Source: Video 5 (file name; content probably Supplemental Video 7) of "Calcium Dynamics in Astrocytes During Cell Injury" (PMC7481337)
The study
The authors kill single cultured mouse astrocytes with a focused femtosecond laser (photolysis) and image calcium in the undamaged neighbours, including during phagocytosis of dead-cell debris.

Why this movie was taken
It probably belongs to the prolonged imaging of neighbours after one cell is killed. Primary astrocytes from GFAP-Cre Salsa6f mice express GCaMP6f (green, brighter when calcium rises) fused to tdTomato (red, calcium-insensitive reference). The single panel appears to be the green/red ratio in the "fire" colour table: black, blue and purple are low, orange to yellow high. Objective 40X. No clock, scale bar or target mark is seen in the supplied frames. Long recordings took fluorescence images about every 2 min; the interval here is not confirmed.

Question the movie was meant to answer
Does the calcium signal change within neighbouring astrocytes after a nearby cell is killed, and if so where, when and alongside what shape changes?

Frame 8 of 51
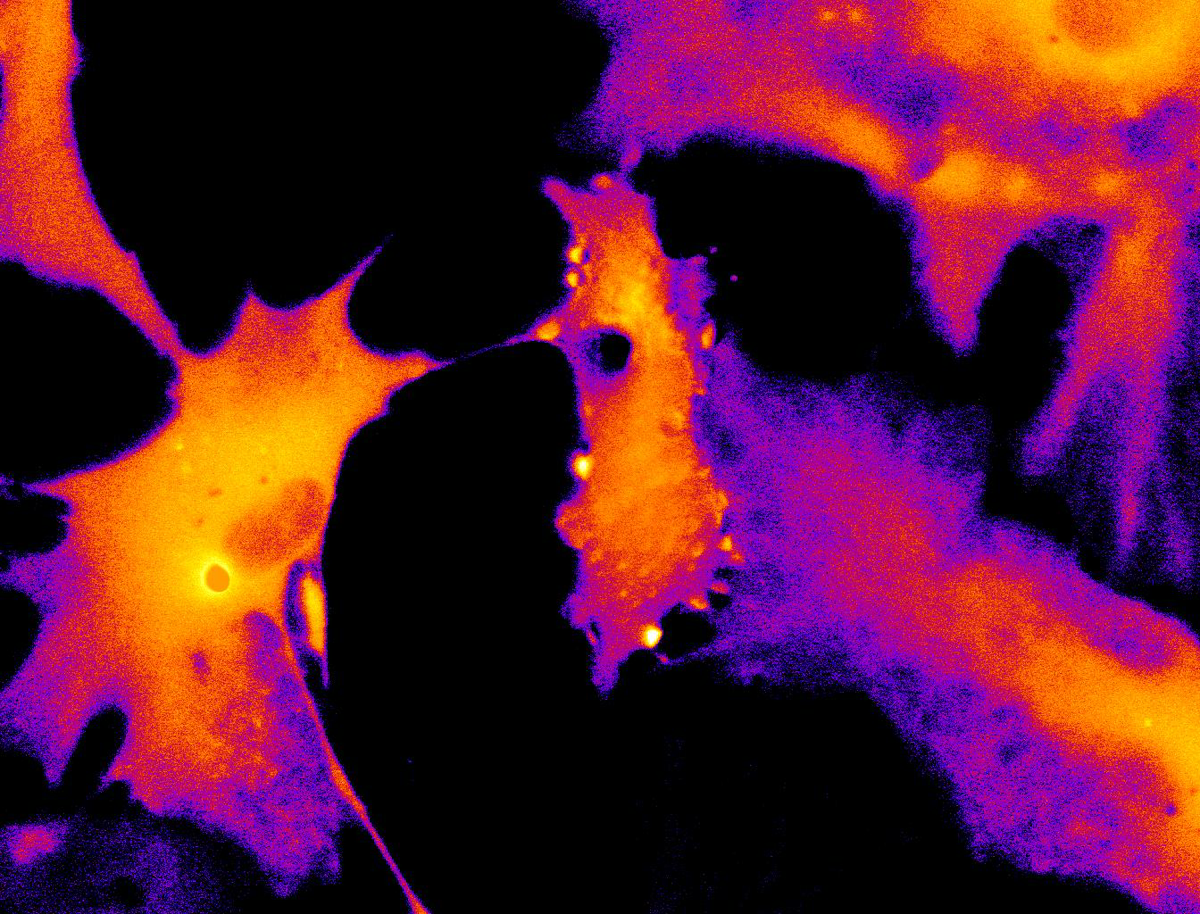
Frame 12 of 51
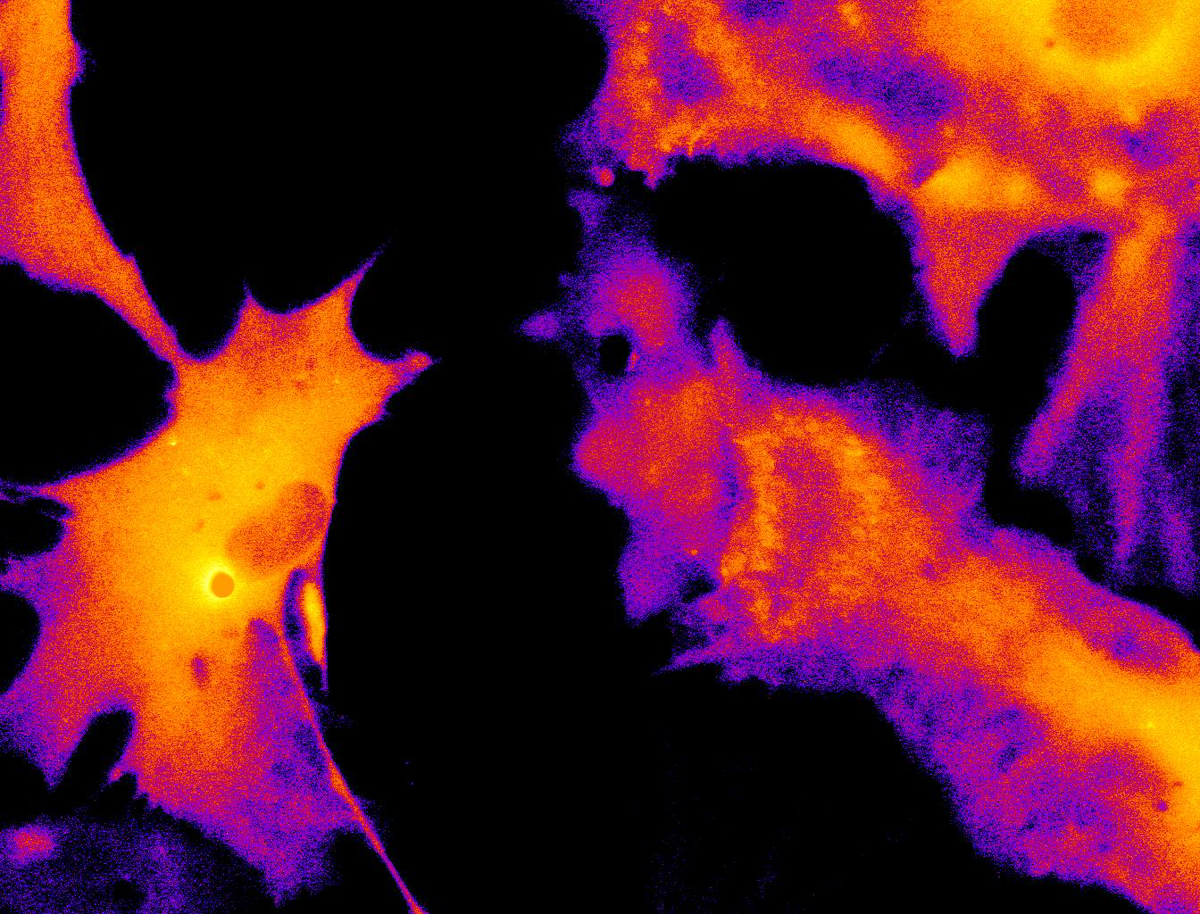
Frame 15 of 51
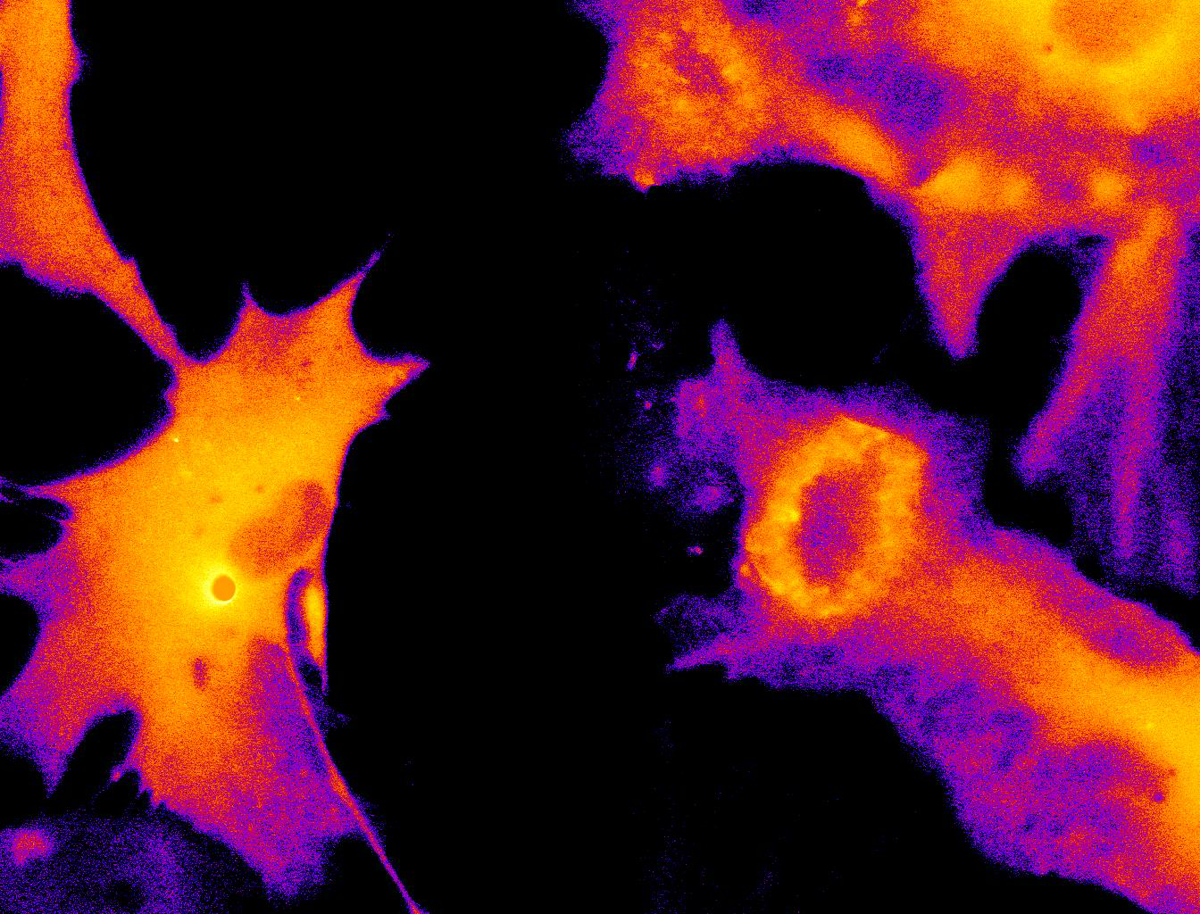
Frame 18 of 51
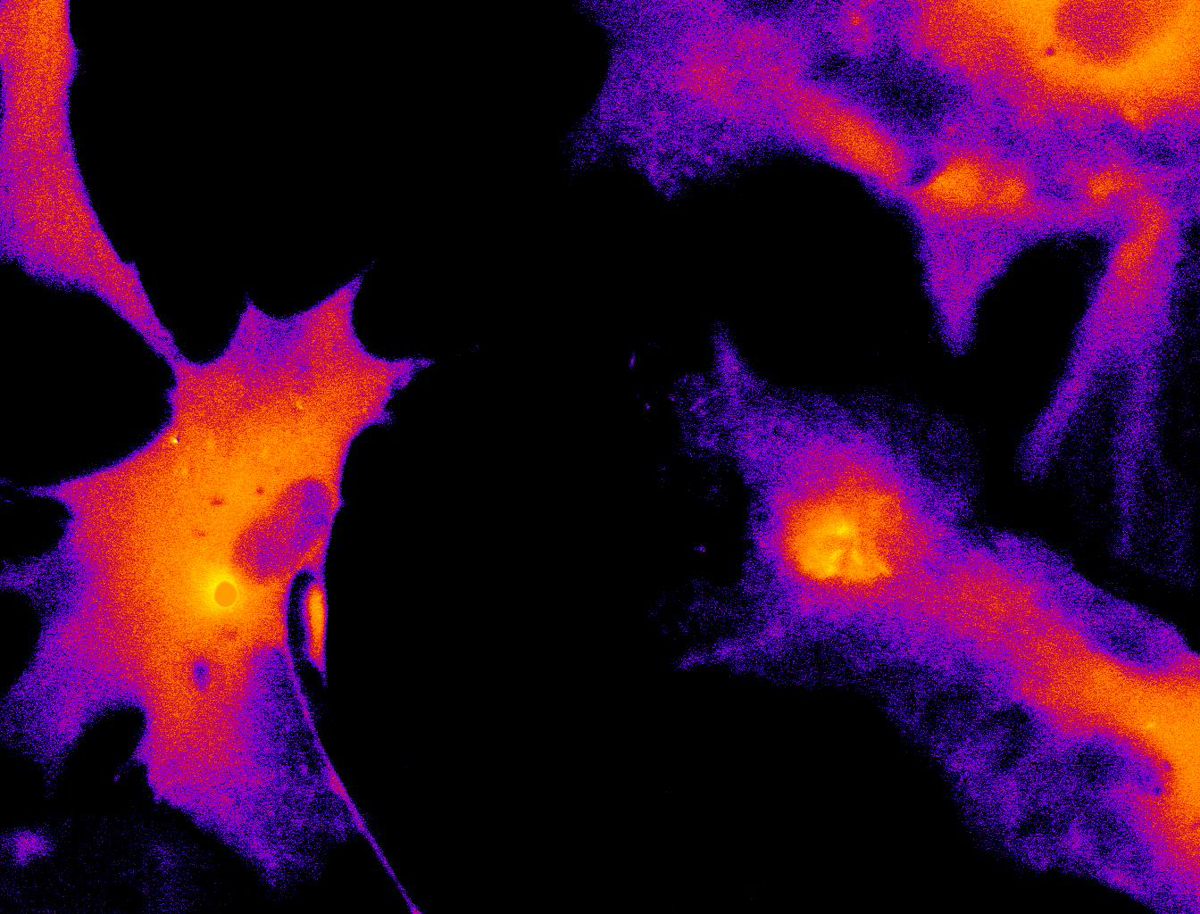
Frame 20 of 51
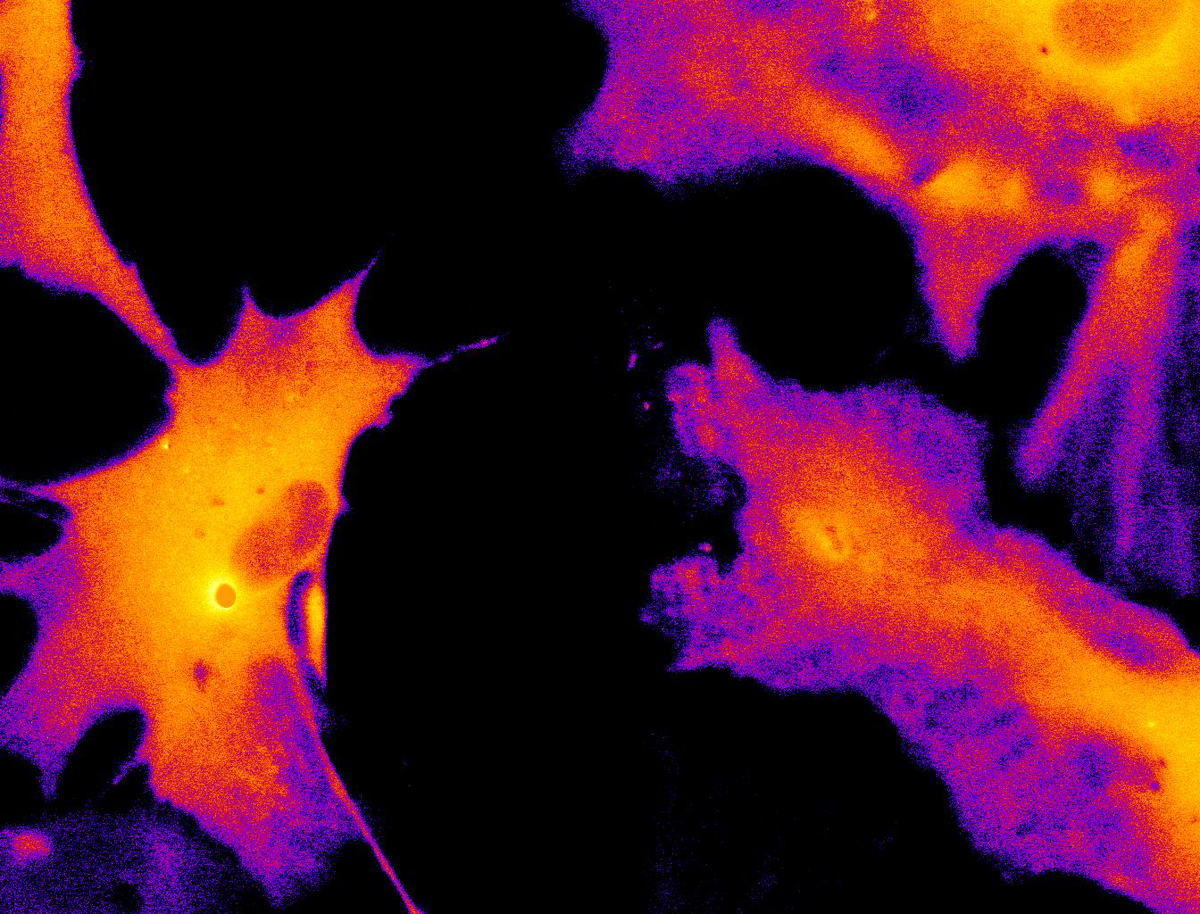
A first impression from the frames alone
First-wave rings appear only in the three cells physically joined to the killed astrocyte. The frames show a ring in each of the three cells joined to the target: the large astrocyte at frame 9, then the broad and upper astrocytes at about frames 11-13. The large cell's tether breaks at frames 8-9, just as its ring appears on the side away from the corpse. No ring is seen in the upper-left or far-right cells, which have no visible link to the target. A freely diffusing signal such as ATP would be expected to recruit by distance, whereas a sudden tension loss or a gap-junction signal would recruit by linkage. Low membrane tension is known to favour ruffling. That the link is the trigger is inference: few cells are visible, distance and linkage are partly confounded, and the large cell's lamella was already patchy before the kill.

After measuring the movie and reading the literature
Two touching cells form rings; rule already published
After one astrocyte is killed, two of the three cells joined to it form clear closing rings while the third, held by a thin thread, shows only a doubtful brief patch; that joined cells respond more often, even through a thread, was published in 2018, and this movie cannot separate contact from distance.

When the central astrocyte is killed between frames 7 and 8, two of the three cells joined to it form clear rings. In the broad cell lying against it, a ring forms at frame 12, tightens through frame 17 and leaves a small dark vesicle; its score rises from 2.6 +/- 1.5 to 27.6. In the upper cell, joined by a short bridge, the score rises from 2.0 +/- 0.8 to 29.6, and the ring is gone by frames 16-17.

The third case, the large cell held by a thread, carries the linkage argument and is doubtful. A speckle-rimmed patch is visible at frame 9. At a centre chosen after seeing it, contrast is 22.0 against at most 6.6 before the kill. But its ring score, 7.8, is below the pre-kill maximum of 8.3, a scan without a chosen centre ranks frame 9 only 31st of 51, and similar speckles occur before the kill and later. The patch has begun at frame 8, with the thread still visible. The thread then fades, as leaking dye would also make it do.

Neither of the two unlinked cells shows a ring, but they are poor controls: they lie about 260-390 pixels away, one is a narrow process, and the other is too streaked for a faint ring to be detected. Contact, distance and shape are confounded. In Video 4 one broadly touching cell makes no ring and the upper cell was ruffling before the kill. In Figure 10 one cell ruffles across a visible gap.

The fire display may not report calcium. It darkens at frame 8 here, and in Figure 7 it darkens in neighbours while green and IMD brighten. The rings are seen; their calcium content, actin basis and trigger are untested.

In print, this is the Figure 11 field: two rings are shown, one is profiled in Figure 12, and three locations are mentioned. Rings are not scored by linkage. The group's 2018 paper did that for phagocytosis: a thread works as well as a broad border (23/37 and 48/74), isolated responses fall with distance, and tension through a filopodium is proposed.

The observation is partly confirmed, the mechanism cannot be told, and the central idea is published. Only a far-side ring on release of one tether would be new, and it rests on one doubtful patch. Cutting the thread without killing the cell would decide it.

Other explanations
(a) Contact-gated trigger by gap junction or tension, about 20%. For: 2018 counts, filopodial 23/37 (62%), clusters 48/74 (65%), mechanotransduction proposed. Against: 2 definite rings of 3 linked cells here; patch begins at frame 8 while the thread is still visible; silent broad contact in Video_4. Sign differs too: 2018 proposes increased tension, the finding a loss.
(b) Diffusible signal with distance decay; overlaps the best explanation. For: definite rings are nearest. In 2018 isolated-cell phagocytosis falls from 14/23 (61%) at 0-5 um to 4/31 (13%) at 15-20 um; by the Figure 11 scale bar (about 0.15 um/px, my estimate) the silent cells lie about 40-60 um away, where none would be expected. Source authors suggest ATP. Against: the large-cell patch, if real, is distant and early.
(c) Large-cell patch is coincident spontaneous ruffling: about 60% for that cell. For: pre-kill and late speckles, rank 31 of 51. Against: local contrast 22.0 versus 6.6.
(d) Artefact of display brightness or codec: rejected for broad and upper rings, which contract over about five frames; not rejected for the patch.
(e) Shape: only flat lamellae can show rings; upper-left is a narrow process, far-right is streaked. Not excluded.

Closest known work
Nearest, opened at passages: PMC5927416 (Wakida 2018). Same laser kill of one astrocyte; joined cells respond more often than isolated ones whether joined by a thread or a broad border; isolated responses fall with distance; ruffling precedes vesicles; tension through one filopodium proposed. Differs: phase contrast, phagocytosis scored, not fluorescent rings; tension increase rather than loss. Left as new: only an early ring on the far side of a tethered cell, which rests on 1 doubtful patch. PMC7481337 (source, opened): the same rings, not scored by linkage. PMC5640625 (opened at passages): astrocyte calcium waves by gap junctions nearby and ATP farther out; no rings. PMC5481797 (abstract only): circular dorsal ruffles as contracting actin fronts, other cells. PMC9012786 (abstract only): Piezo1 activation inhibits ruffling and macropinocytosis; no cell killing.

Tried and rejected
A check gave no output; redone at quarter resolution. A check: large-lamella score was dominated by a permanent vacuole and the tether window was misplaced; both corrected in a check. Texture did not separate the patch (8.4% at frame 9 against 6.9-8.1% before). Unselected scan in a check did not isolate the patch; it is also sensitive to shading, and it gives large values in far-right and distal regions with no visible ring, so it is a weak test. Video_7.AVI is a different field. Colour table is approximate (mean error about 11). Searches on tension and neighbour death found no ring study; searches were limited.

